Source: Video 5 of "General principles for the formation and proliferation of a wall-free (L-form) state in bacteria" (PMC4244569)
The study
The authors block peptidoglycan precursor synthesis with antibiotics in several bacteria to obtain cells without a cell wall (L-forms), kept in osmoprotective medium, and study how these cells behave and whether the rate of fatty acid (membrane) synthesis matters to them.

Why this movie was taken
It is the untreated control of a pair testing cerulenin, an inhibitor of fatty acid synthesis; the companion movie has 2 µg/ml cerulenin, this one has none. The cells are Corynebacterium glutamicum ATCC13032 L-forms in liquid nutrient broth with sucrose-containing L-form supporting medium (NB/MSM) and D-cycloserine, which blocks the Ddl step of wall precursor synthesis. According to the methods, cells were placed in an adherent glass-bottom dish and washed before imaging with a ×100 oil lens. Single panel, phase contrast, no fluorescent marker; cells appear dark on grey. One frame every 5 min, 200 frames, clock printed from 0 to 995 min. Scale bar 3 µm.

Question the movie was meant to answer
Without the fatty acid synthesis inhibitor, what happens to the shape, size and number of these wall-free cells over about 16 h?

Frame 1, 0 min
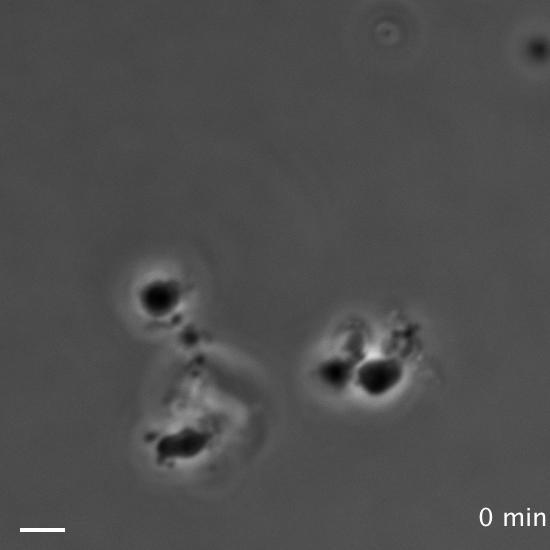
Corynebacterium glutamicum normally grows as a short rod, adding new envelope at its poles. Its peptidoglycan carries arabinogalactan and a mycolic-acid outer layer, and it bears turgor and sets the cell's shape. Here D-cycloserine blocks Ddl, which joins the D-alanine pairs needed for wall precursors, so the cells live as L-forms, bounded mainly by membrane and protected from bursting by the sucrose medium. In other L-forms, notably Bacillus subtilis, proliferation does not need the FtsZ division machinery: when membrane is made faster than volume grows, the excess surface makes the cell bulge, extend and break into smaller units (PMC5390494). With no cerulenin, fatty acid synthesis is unrestricted here, so this control shows what the cells do with a normal membrane supply.

At the start the cells have lost the regular rod shape. A few phase-dark, presumably cytoplasm-filled bodies are rounded and about 1.5–2.5 µm across, while one is elongated and knobbly, about 3.5 µm long, as expected for a membrane with surface to spare. Small dark bodies lie in a loose line between the rounded cell and the elongated one, and pale granular material clings to both clusters. These could be products of earlier scission, or shed vesicles and lysis remains; one frame cannot tell which can grow.

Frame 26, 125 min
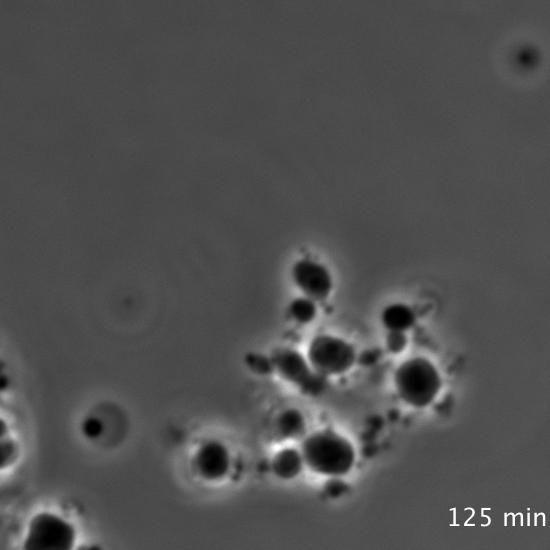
The L-forms are growing and reshaping without settling into a regular form, as expected when membrane supply is unrestricted. By 30 min one cell had drawn out a tail about 4 µm long. At 60–65 min a cell there was a long, curved tube, at 70 min it tapered to a dark round end, at 85 min bulges were joined by a narrower neck, and by 95–100 min separate rounded bodies lay in its place. These shapes fit excess membrane surface driving extrusion and scission, with no consistent mid-cell constriction, although separation itself is not resolved and FtsZ cannot be assessed. The uppermost cell had lengthened by 105 min, with a small dark body that has sat at its end since 90 min.

The cluster now has about ten sizeable dark bodies, versus four at the start, the largest about 2.5 µm in mean diameter and just under 3 µm long. Division probably contributes, but cells shift between frames and others have entered at the edge, so this is not a clean growth rate. Paler bodies may contain less dense cytoplasm or lie out of focus; the tiny granules' viability remains unknown.

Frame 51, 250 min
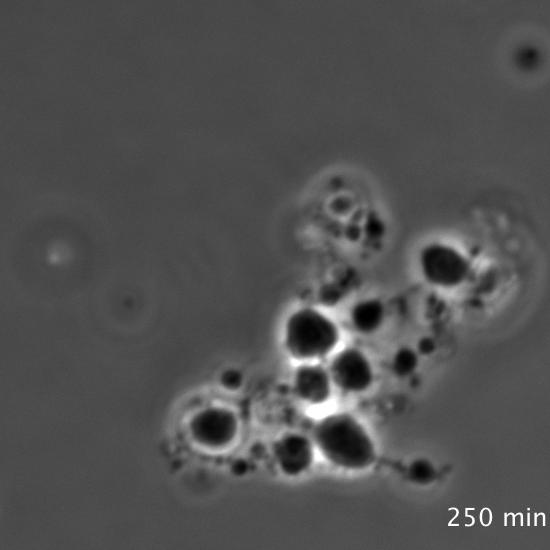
The L-forms keep growing and budding irregularly, with little net gain in number: about ten sizeable dark bodies, much as at 125 min, though several are now larger, up to about 2.7 µm. The clearest budding is at the large lower cell, which had strings of small bodies beside it around 145 min. A dark bead about 1.3 µm wide has stayed at its tapered side since about 170–180 min, and from 205 min a thin thread joins the two; the bead swings about but has not come away. A membrane with excess surface would probably extrude such a tube. In Listeria L-forms similar 'pearled' products stay linked to the mother cell by elastic membrane tubes that carry cytoplasm (PMC5123018), so this product may still be fed by its mother.

In the centre, a dark and a paler body were joined around 165 min; two bodies there were small at 210 min and are now rounded, separate and about 2 µm wide. If they are the same cells, some small products can grow.

Pale, granular, vesicle-filled patches now lie at the top and right, where dark cells sat at 230 min. Lysis may have released these contents, but cells out of focus, or debris carried in with passing cells, could look the same.

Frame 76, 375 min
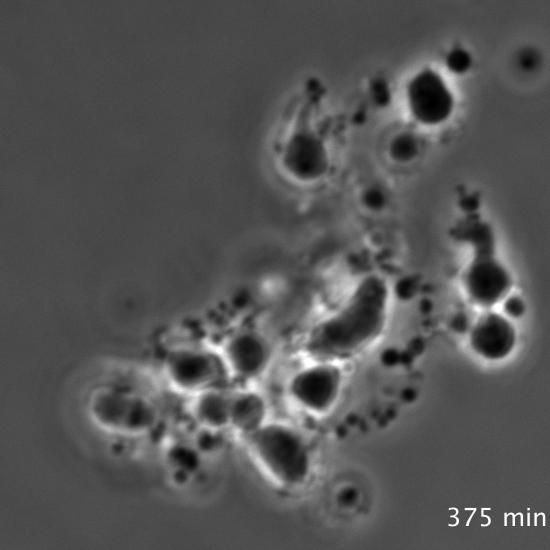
The L-forms are now multiplying as well as changing shape: about fourteen sizeable bodies are present, against ten at 250 min, and most are still no wider than 2–3 µm. Growth is therefore probably being partitioned among more cells rather than only enlarging existing ones, although drift still prevents a clean division count.

The products are very unequal. On the right, the lobed cell seen from 270 min was two lobes joined by a neck at 315–320 min, with a smaller body attached, and two rounded bodies with a bright gap between them lay there at 330 min; one body there now extends a knobbly process. A central cell is elongated and curved, and bead strings have become more extensive. The bead tethered to the lower cell has grown to about 1.6–1.8 µm and its thread was still there at 370 min, so a small product can enlarge without coming free. Now the bead is out of focus and the thread is not seen, which is no evidence of scission. This variety fits surplus membrane deforming and breaking at irregular sites, without proving that mechanism.

Dark cells occupied both pale patches again by 270 min, so my earlier suggestion of lysis there is weakened; defocused or moving cells could explain them.

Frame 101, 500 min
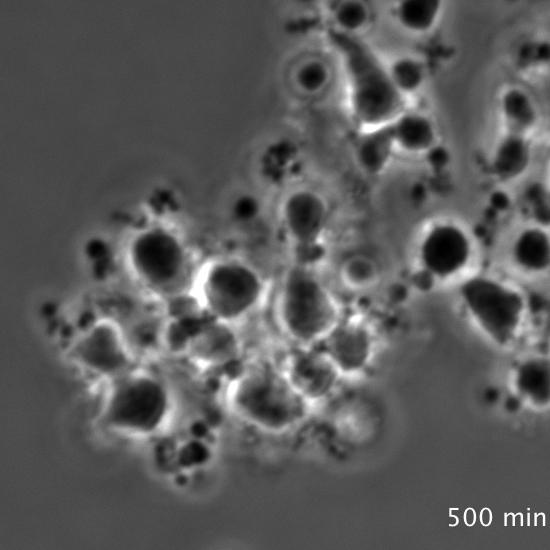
The L-form population keeps expanding while typical cell size barely changes, as expected if growth is repeatedly divided into new units. About twenty sizeable bodies are present, versus fourteen at 375 min, still mostly 2–3 µm across. Cells entering from the top and right account for part of that gain, so it is not a division rate.

The best candidate for a division is at the left edge of the cluster: an elongated, bent body at 460 min was two unequal lobes joined by a neck at 480–485 min, and two adjacent bodies with a pale boundary lie there now. Surplus membrane probably lets such necks narrow and break without a placed septum, though the break itself is unresolved. Shape changes within 20 min: a neighbouring cell had a tail at 480 min and is now rounded. Another cell, higher up, is drawn into a long taper.

The tethered bead was back in focus with its thread at 390 min, was lost to view around 415–420 min, and a body in the same place at 440–495 min is about 2 µm wide, so the bead has probably grown into a full-sized cell. It turns pale and then dark again within 5–10 min as it bobs through focus, as it does now. Several lower cells that look pale and mottled are therefore probably also out of focus, although internal vesicles or overlap could contribute.

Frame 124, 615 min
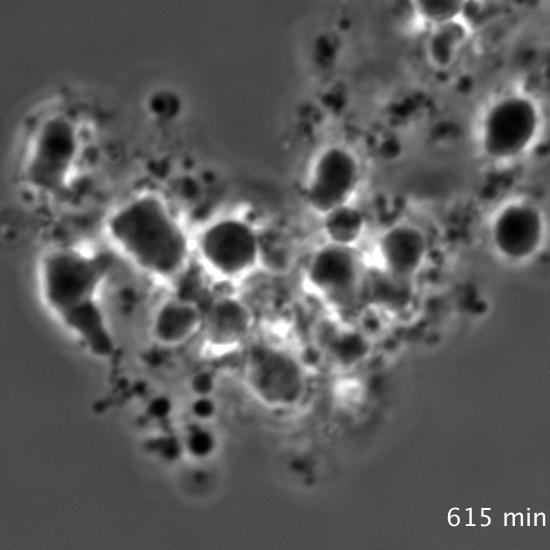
The L-forms keep remodelling, but this interval adds few large cells: about fifteen sizeable bodies are visible, versus twenty at 500 min. Cells have left at the right and one entered from the left at 540 min, so the fall is no evidence of death. Typical cell size remains 2–3 µm, while small dark bodies have spread. The once-tethered body at the lower right has grown to about 2.3 µm and has not divided.

The leftmost lower cell extruded a tail by 575 min; a thick, knobbly process now points toward scattered beads, consistent with excess membrane being drawn out and fragmenting. Its large neighbour bent and, at 575–585 min, carried a round bud on a short neck at its upper end. The bud was gone at 590 min and small dark bodies lay just above the cell at 595 min, so it probably released a small product, although the bud could have been drawn back. Elsewhere a small body has sat between two larger cells since about 525 min, so separation, if they are connected, can be slow.

A central cell has shown a pale ring in some frames since 480 min and an almost uniformly dark body in others, including 525, 550 and now. A ring that comes and goes within 5 min is more probably a cell rocking through focus than a lasting internal vesicle, though other L-forms do make such vesicles (PMC5123018).

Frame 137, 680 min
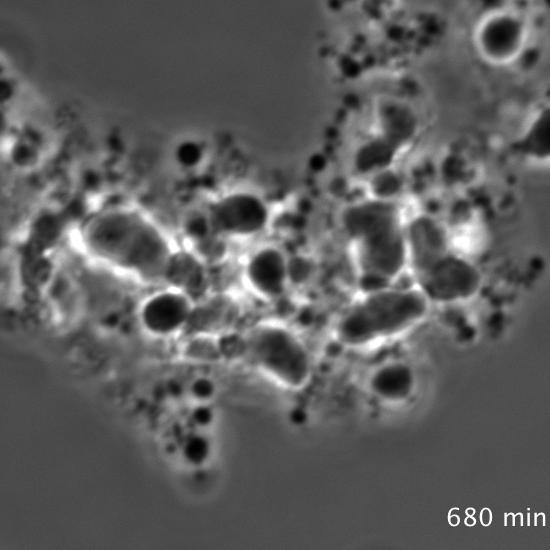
The L-forms keep drawing out and breaking up, with little net gain in large cells: about fifteen sizeable bodies remain, while small dark ones have become more abundant, notably in the cluster at the top. The tailed cell at the far left gives the clearest change. By 625 min its tail had thinned toward the beads, at 635 min several smaller bodies occupied its place, and now an irregular, paler strand lies there. That fits surplus membrane letting one cell break into unequal pieces, though movement out of focus contributes and the breaks are unresolved.

Elsewhere growth outpaces division. The lower right cell went from lobed, to tapered around 650 min, to a body about twice as long as wide, and the large left cell remains elongated and undivided. The upper cell, oval at 660 min, is now two lobes, perhaps a division under way or a sharp bend.

Cells also come and go: the central dark cell was absent at 670 min, too fast for growth, so it probably moved into view.

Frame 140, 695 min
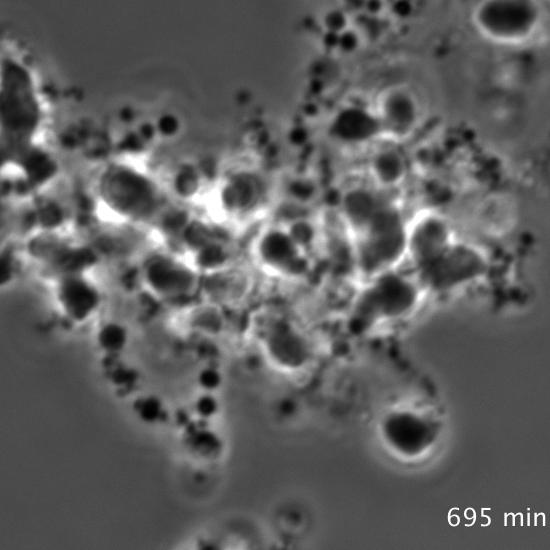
The L-forms are splitting unequally within minutes, as expected if surplus membrane lets narrow connections fail without a placed septum. The upper two-lobed cell gives the best sequence: its lobes were rounded by 685 min, drawn apart with a tapered link at 690 min, and are now a lemon-shaped body pointing at a round one. This favours division over the sharp bend I considered, although the final break is unresolved.

The large left cell, long undivided, narrowed at its paler end by 685 min and stretched by 690 min; a shorter oval with small bodies beyond it now occupies that place. Its drawn-out end is probably paler and partly out of focus rather than shed, so this is extension, not a clear division. The lower right cell changed from a smooth elongated body to a lobe with a beaded tail, so membrane is still being redistributed.

At the far left, an elongated body seen by 685 min gives way to separate dark bodies above a lengthening bead string. Another cell entered at the left edge, so net numbers remain unreliable.

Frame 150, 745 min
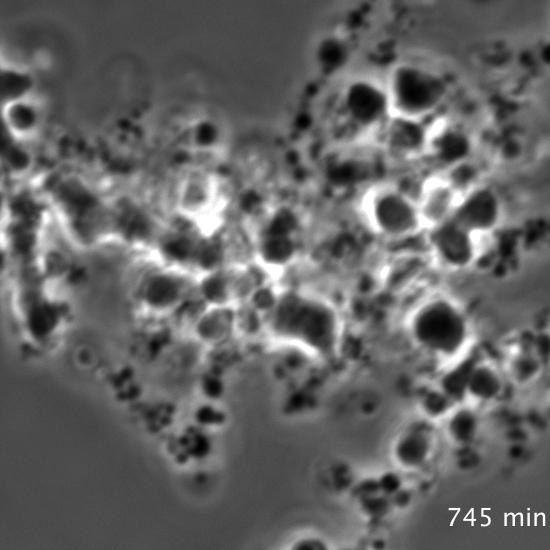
The L-forms are still dividing by elongating, narrowing and breaking, and in this interval more large bodies result: over twenty, against about fifteen at 680 min. A cluster arriving from below adds several, so this is not a growth rate.

In the cell mass, the large lobed cell drew its upper lobe outward by 705–710 min, and two rounded bodies occupied its place by 720–735 min. This fits surplus membrane letting a neck fail without a placed septum, though the break itself is unresolved. The large left cell was drawn into a taper from 700 min and became a long, knobbly tube by 730–735 min; several irregular dark bodies now lie along that line, probably fragments.

Not every cell divides: the large lower right cell, probably the former bead, has reached about 2.5 µm, is rounded and remains whole. If it is the bead of 180 min, its volume has risen about sevenfold without a division. The cell with the beaded tail became lobed and its region is now pale and streaked, from lysis or from movement out of focus.

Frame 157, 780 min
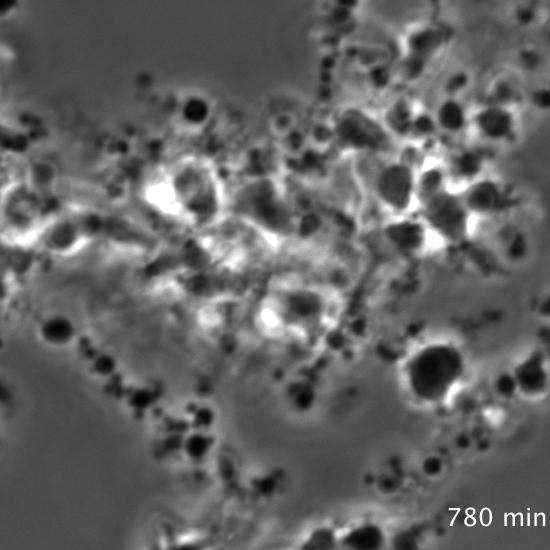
The L-forms are still being partitioned into unequal products, with small bodies gaining more than large ones: roughly fifteen sizeable cells remain, against over twenty at 745 min. Most of the cluster that arrived from below was gone within 5–10 min, so the earlier rise was largely traffic.

At the far left, the knobbly tube persisted to 760 min, and by 765 min separate dark, blocky pieces lay along its line. Surplus membrane probably narrowed and broke the tube at irregular sites. The rounded body and bead string below it were already there at 705–730 min, so they are not products of this break. A chain at lower right at 770 min had bodies joined by tapered links, consistent with the same process. In the upper right, several smaller round bodies occupy the place of two large cells, through fragmentation or replacement.

One oval cell nearby stayed whole. In the mass, the blocky lower cell was little changed to 775 min; it now shows a smaller dark core with bright surroundings, most likely because it lies out of focus. The large lower-right cell was missing from its usual place at 760–765 min, so the one there since 770 min may be another.

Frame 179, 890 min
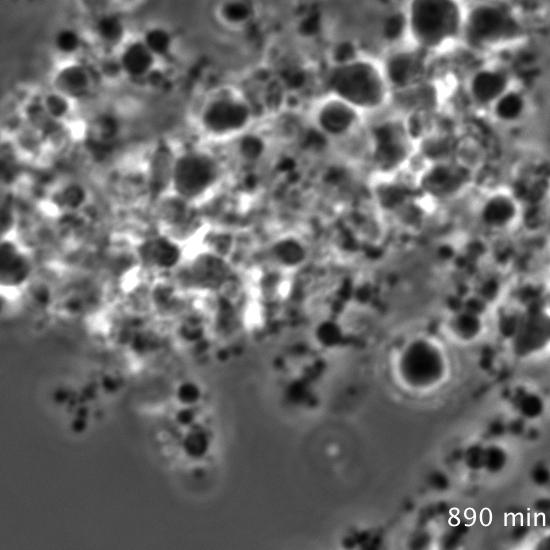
The L-form population is still expanding by partition into small units: about twenty-five sizeable bodies are visible, versus roughly fifteen at 780 min, most still 2–3 µm or smaller, and the mass now fills the formerly empty medium above it. Traffic contributes: a second mass pushed in from below at 785–850 min and had mostly drawn back to the lower right by 880 min, so this is no division rate.

Extrusion continues. At the left, a long tube joined rounded bodies at 830–840 min, was in shorter irregular pieces by 845–850 min and could no longer be made out by 855 min. Near the top left, a cell drew out a knobbly tail by 870–880 min, and a cluster of separate round bodies lies close by now. Both fit surplus membrane breaking at irregular necks, though movement could also explain the losses. The blocky cell in the mass was large and dark again by 785–800 min and bilobed at 815 min, so it had not lysed.

Pale, bright-edged rings on the right need not be emptied cells: one seen at 880 min lay where a dark round cell stands now, and a cell moving through focus would look like this. Death is therefore not shown here. The large lower-right cell came and went, so the round one there now need not be the same.

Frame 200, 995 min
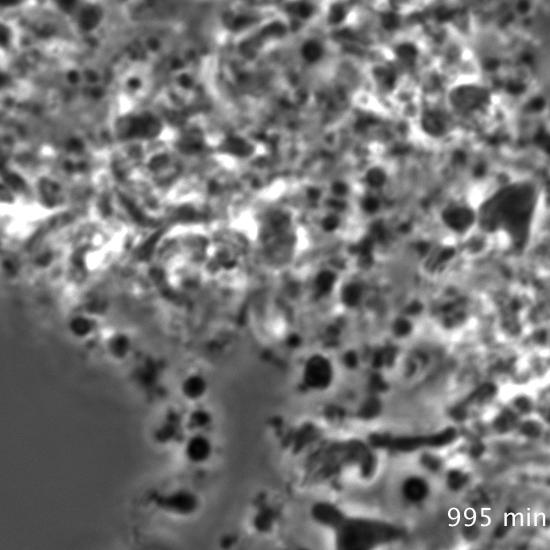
With membrane synthesis unrestricted, the L-forms end the movie as a crowded, multilayered population that keeps deforming and fragmenting. They now fill most of the field, and many rounded bodies are clearly smaller than the large cells of 890 min. A second mass moved in from below at 910–960 min and merged with the first, so the final spread combines proliferation with traffic, and overlap prevents a useful count.

Extrusion is still active: at 980 min a curved tube lay along the lower mass next to a straighter, swollen one. The curved tube has since shortened into a knobbly, lobed body, while the straight tube is still there. Surplus membrane probably let the first retract or break. The large lower-right cell, round and about 2.7 µm across at 910 min, became angular by 930 min, about 3.4 µm long at 940 min and bent into lobes at 955 min if it is the same cell. Such quick changes fit a slack membrane pulled or pressed by its surroundings better than a stiff shell. The small group at the lower edge did not enlarge, its biggest body staying about 1.3 µm wide, so growth is uneven.

Over about 16 h, this control shows more cells of irregular shape without sustained enlargement; cerulenin's effect needs the companion movie.

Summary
D-cycloserine blocks wall precursor synthesis in these *C. glutamicum* L-forms, so they lack the rod shape a complete wall would impose. From other L-forms, notably *B. subtilis*, surplus membrane is known to let cells bulge, extend and break without FtsZ (PMC5390494). The shapes here fit that model, but the movie marks neither membrane nor FtsZ. About four sizeable bodies at 0 min became about ten by 125 min, as cells drew out tails and a long curved tube. Numbers were still about ten at 250 min, about fourteen at 375 min and twenty at 500 min, as cells extruded tails, knobbly processes and bead strings. From about 170 min one bead stayed tethered to its probable mother by a thread, and it seems to have grown from about 1.3 µm to 2.5 µm by 730 min. At 315–330 min and 685–695 min two-lobed cells drew apart, and at 705–735 min another cell's lobe moved outward and two rounded bodies took its place. By 890 min about twenty-five sizeable bodies were visible, and by 995 min a crowded, layered population filled most of the field. Arriving cells contributed, particularly at 745, 785–850 and 910–960 min.

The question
The movie answers this partly. Shape is clear: without cerulenin, cells stay irregular and keep changing between rounded, lobed, tapered and tubular forms (375, 680, 745 and 995 min). Size is fairly clear: most large bodies remain 2–3 µm wide, small ones become abundant, and there is no general enlargement, although a few cells exceed 3 µm in length, such as the angular one at 940 min. Number rises greatly from 0 to 995 min, and unequal splitting probably contributes. Drift, overlap and defocus prevent a division rate or viable count. This control alone cannot show that proliferation depends on fatty acid synthesis. In the companion movie with 2 µg/ml cerulenin, the large cells round up and end as smooth spheres roughly 5–8 µm across, with few new cells. That contrast supports a need for membrane supply to deform and divide, from one field of each.

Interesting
First, small products have different fates. The tethered bead doubled its width in about 9 h, roughly an eightfold rise in volume, whereas a group of small bodies at the lower edge stayed about 1.3 µm wide from 615 to 995 min. The first may have received a chromosome, or been fed through its thread, as in *Listeria* L-forms, whose membrane tubes carry cytoplasm (PMC5123018); the others may lack DNA. Confidence is moderate for the sizes, because the bead was lost to view around 415–420 min, and low for the cause. DNA labelling, photobleaching across a thread and lineage tracking in a flow chamber would test it.

Second, mottled cells and a pale ring in one cell (480–610 min) could suggest internal vesicles formed by inward-folded membrane. The ring alternated with a dark cell within 5 min, and the former bead turned bright and dark again as it bobbed, so focus is the likelier cause. Confidence in vesicles is low. Membrane dye, cytoplasmic GFP and a fluid-phase tracer in confocal stacks would distinguish vesicles from lysis.

Third, some cells take angular or tubular outlines (745, 930–995 min), but these change within 5–15 min: one large cell went from round at 920 min to angular at 930 min. That fits a slack membrane drawn out by adhesion, crowding or flow, and argues against a stiff wall remnant, though patches of peptidoglycan or mycolate envelope are not excluded. Confidence is moderate for the shapes and low for the cause. Fluorescent D-amino acids, trehalose-based mycolate probes and imaging of isolated cells would separate these possibilities.

